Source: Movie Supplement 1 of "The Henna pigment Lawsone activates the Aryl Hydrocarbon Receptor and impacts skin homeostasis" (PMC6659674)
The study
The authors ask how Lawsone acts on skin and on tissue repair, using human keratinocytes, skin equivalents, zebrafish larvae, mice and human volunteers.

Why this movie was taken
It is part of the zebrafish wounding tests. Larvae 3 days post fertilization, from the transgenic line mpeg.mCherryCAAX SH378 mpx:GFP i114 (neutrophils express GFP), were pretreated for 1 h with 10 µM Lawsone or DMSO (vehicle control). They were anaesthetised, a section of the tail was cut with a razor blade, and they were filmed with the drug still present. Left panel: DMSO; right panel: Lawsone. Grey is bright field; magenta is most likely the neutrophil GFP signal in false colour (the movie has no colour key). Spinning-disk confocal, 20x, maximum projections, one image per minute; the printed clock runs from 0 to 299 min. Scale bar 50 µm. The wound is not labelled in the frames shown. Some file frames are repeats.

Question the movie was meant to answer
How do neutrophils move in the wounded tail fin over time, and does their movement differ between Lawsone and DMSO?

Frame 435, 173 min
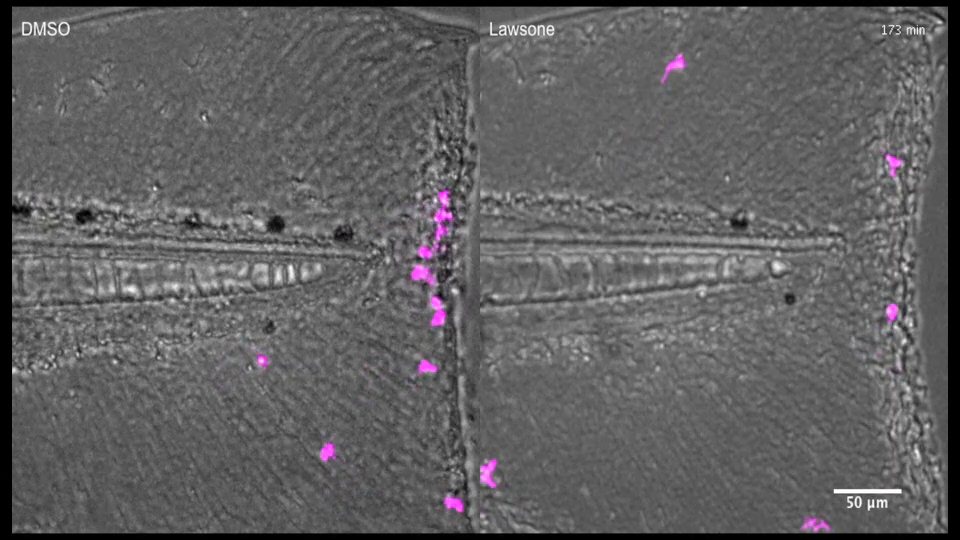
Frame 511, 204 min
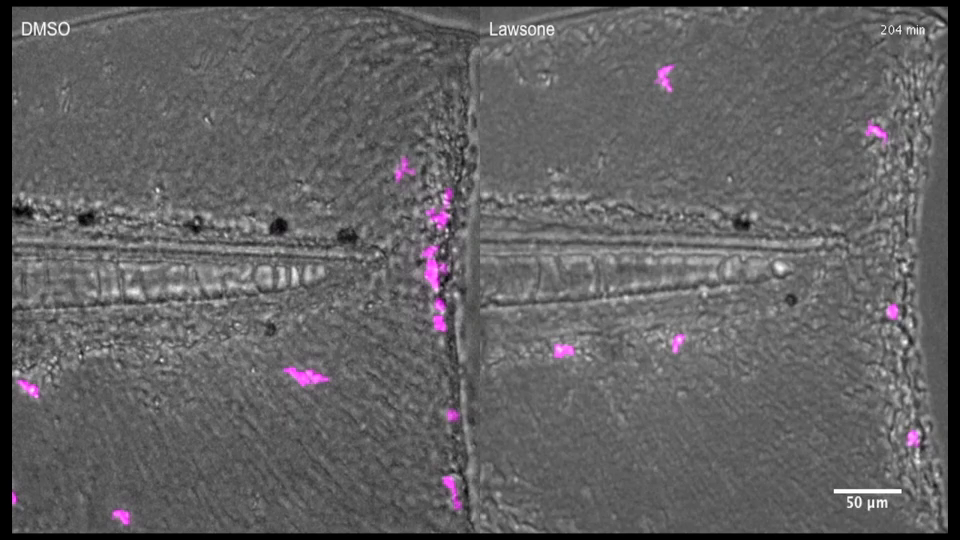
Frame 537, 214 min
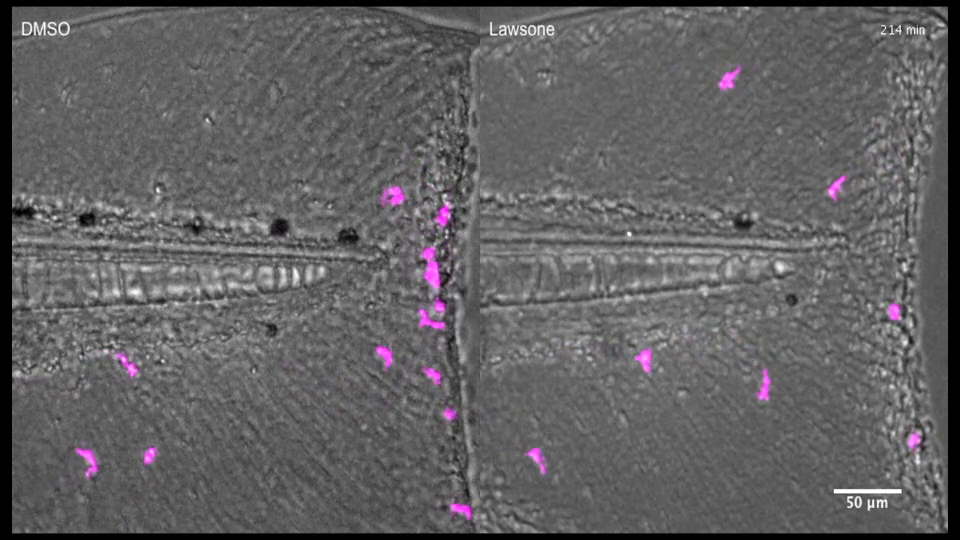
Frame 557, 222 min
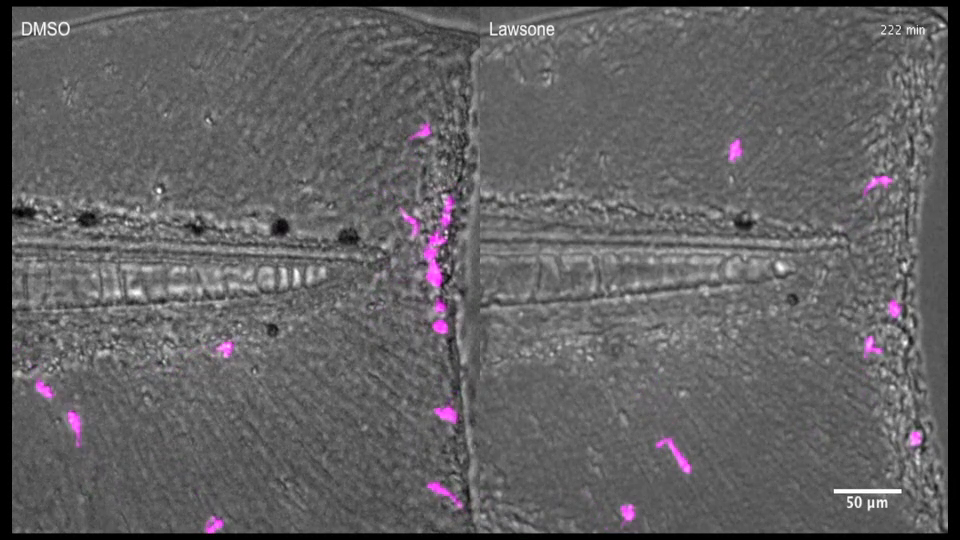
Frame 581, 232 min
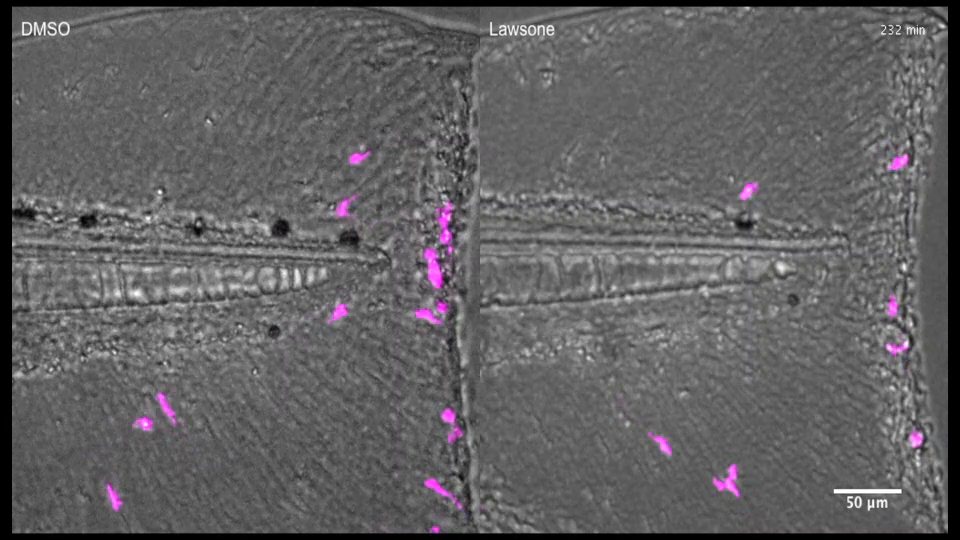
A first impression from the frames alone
The longest-held Lawsone neutrophil sits where another neutrophil lost its label. Seen: a rounded wound cell disappears near 170 min. A cell that had just reached the cut moves along the margin to nearly the same position by 173 min, rounds up, and stays about 100 min until roughly 276 min. Most neighbours in this larva shuttled in and out within tens of minutes. Inference: remains of the first cell may have drawn and arrested the second, perhaps through uptake of debris or a local signal. Chance reuse of a favourable niche fits equally well. The DMSO cell lost near the notochord tip was not replaced in this way, so any rule would depend on location.

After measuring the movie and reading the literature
A neutrophil settles where another just vanished
In one Lawsone-treated zebrafish larva with a cut tail, a round neutrophil lost its label within a minute, and a neighbour that had already begun moving towards it reached the same spot about 3 minutes later and stayed for about 100 minutes; whether the loss caused the stay is untested.

This is one event in one larva. The movie has no death dye, macrophage channel, depth or sham control, so the cause cannot be tested from it.

The sequence itself is real. In the Lawsone larva a neutrophil reached the mid-ventral wound margin at about 156 min, rounded up and stopped. It was full-sized and bright at 169 min and gone at 170 min. Other cells in both panels stayed visible, and no track leads away. A bright-field spot was seen there for the next two minutes, a rise matched at 1% of other margin positions, though it was not unusual against later frames. Rupture is the simplest reading; departure in depth or unseen uptake is not excluded.

A second neutrophil, paused about 50 µm away, came within 2 µm of that position by 173 min. It rounded up, stayed about 103 min and crawled off alive.

Did the loss cause the stay? Several results speak against a strong claim. The second cell had already closed from 51 to 40 µm while the first was still bright, so debris did not start the approach; a failing but intact cell might have. It moved faster after the loss, but 13% of this larva's three-minute windows are as fast. Two other margin places were each used by one neutrophil and later by another although the first had walked away, though these are the same two cells, the returns were slower and the stays short. Long holds occur without a visible loss: about 60 min at the lower margin, and up to 97 min in DMSO.

In the DMSO larva a rounded, motionless cell near the notochord tip also vanished between 132 and 133 min. No neutrophil came closer than 16 µm in the next 20 min; later ones passed within about 3-6 µm, and no 6-min stop at that place was found. So replacement followed one of two losses, and the sudden loss is not special to Lawsone.

The paper reports only movement statistics and says Lawsone neutrophils are not arrested at the wound; this cell is an exception in its own movie. Fig. 4C and Figure Supplement 4 do not show the event. Close precedents exist: rounded pioneer neutrophils that release contents and attract others in the same fish wound, neutrophils that halt on necrotic tissue, and neutrophils that eat dead neutrophils. What remains new is one single-file replacement. Killing single margin neutrophils by laser, with sham-irradiated sites beside them, would decide it.

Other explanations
1. Dying cell 1 or its remains drew and/or held cell 2 (about 35%). For: speed-up after the loss, 1.8 µm match, long rounded hold, bright-field spot. Against: approach began at least 3 min before the loss; no uptake visible; the DMSO loss was not followed by a stay. A signal from an intact but failing cell 1 would fit the early start.

2. Cell 1 left the imaged depth or was taken up by an unlabelled macrophage (about 20%). For: no depth or macrophage channel shown. Against: full-size immobile signal gone in one minute in a maximum projection, no track leading away. This is not excluded, and it is the first reader's own refutation condition.

3. Imaging, codec or display artefact (under 3%): other cells persist, frames are distinct and the site is dark at 170 and 171 min before cell 2 enters.

4. Track swap (under 3%): cell 2 is visible separately in every minute from 163 to 173 min while the site is dark.

5. A Lawsone effect: not supported; n = 1 larva each, and the DMSO larva also shows a one-minute loss and long holds.

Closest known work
Nearest: PMC8298094 (Isles 2021, opened by passages). Same: 3 dpf zebrafish tail wound, mpx:GFP, a rounded still pioneer neutrophil that releases cell contents and to which others migrate. Differs: many neutrophils gather on a pioneer that excludes propidium iodide before the swarm; here one neighbour takes the place of one cell whose label has gone. Against our idea, that paper shows an apoptotic neutrophil not followed by clustering.

PMC7372224 (Poplimont 2020, opened by passages). Same: zebrafish neutrophils halt on contact with necrotic tissue; dying ones lose cytosolic signal, then take up propidium iodide. Differs: 20-60 min after wounding, and dying cells usually leave the cluster.

PMC1716176 (opened by passages). Same: neutrophils engulf apoptotic neutrophils or debris. Differs: mouse lung, fixed tissue.

Lämmermann 2013 and Uderhardt 2019 are known here only as cited in those papers. Left as new: one one-for-one replacement with a long hold and no swarm.

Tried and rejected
First tracker sampled some minutes wrongly; replaced by all 300 images. My earlier reading that three different neutrophils used the upper site was wrong: tracks 2 and 17 are one cell, and track 26 probably continues track 16. The lower-margin return is very probably one cell, so it is not counted as re-use by another cell. Three DMSO tracks ending near 170 min were merges or tracker breaks, not a shared dropout. Most DMSO endings are merges in the cluster and cannot be scored. A faint halo after the loss is at codec-residue level. Margin null timed out, redone. Supplement pages 7 and 8 could not be shown; the figure was page 6.

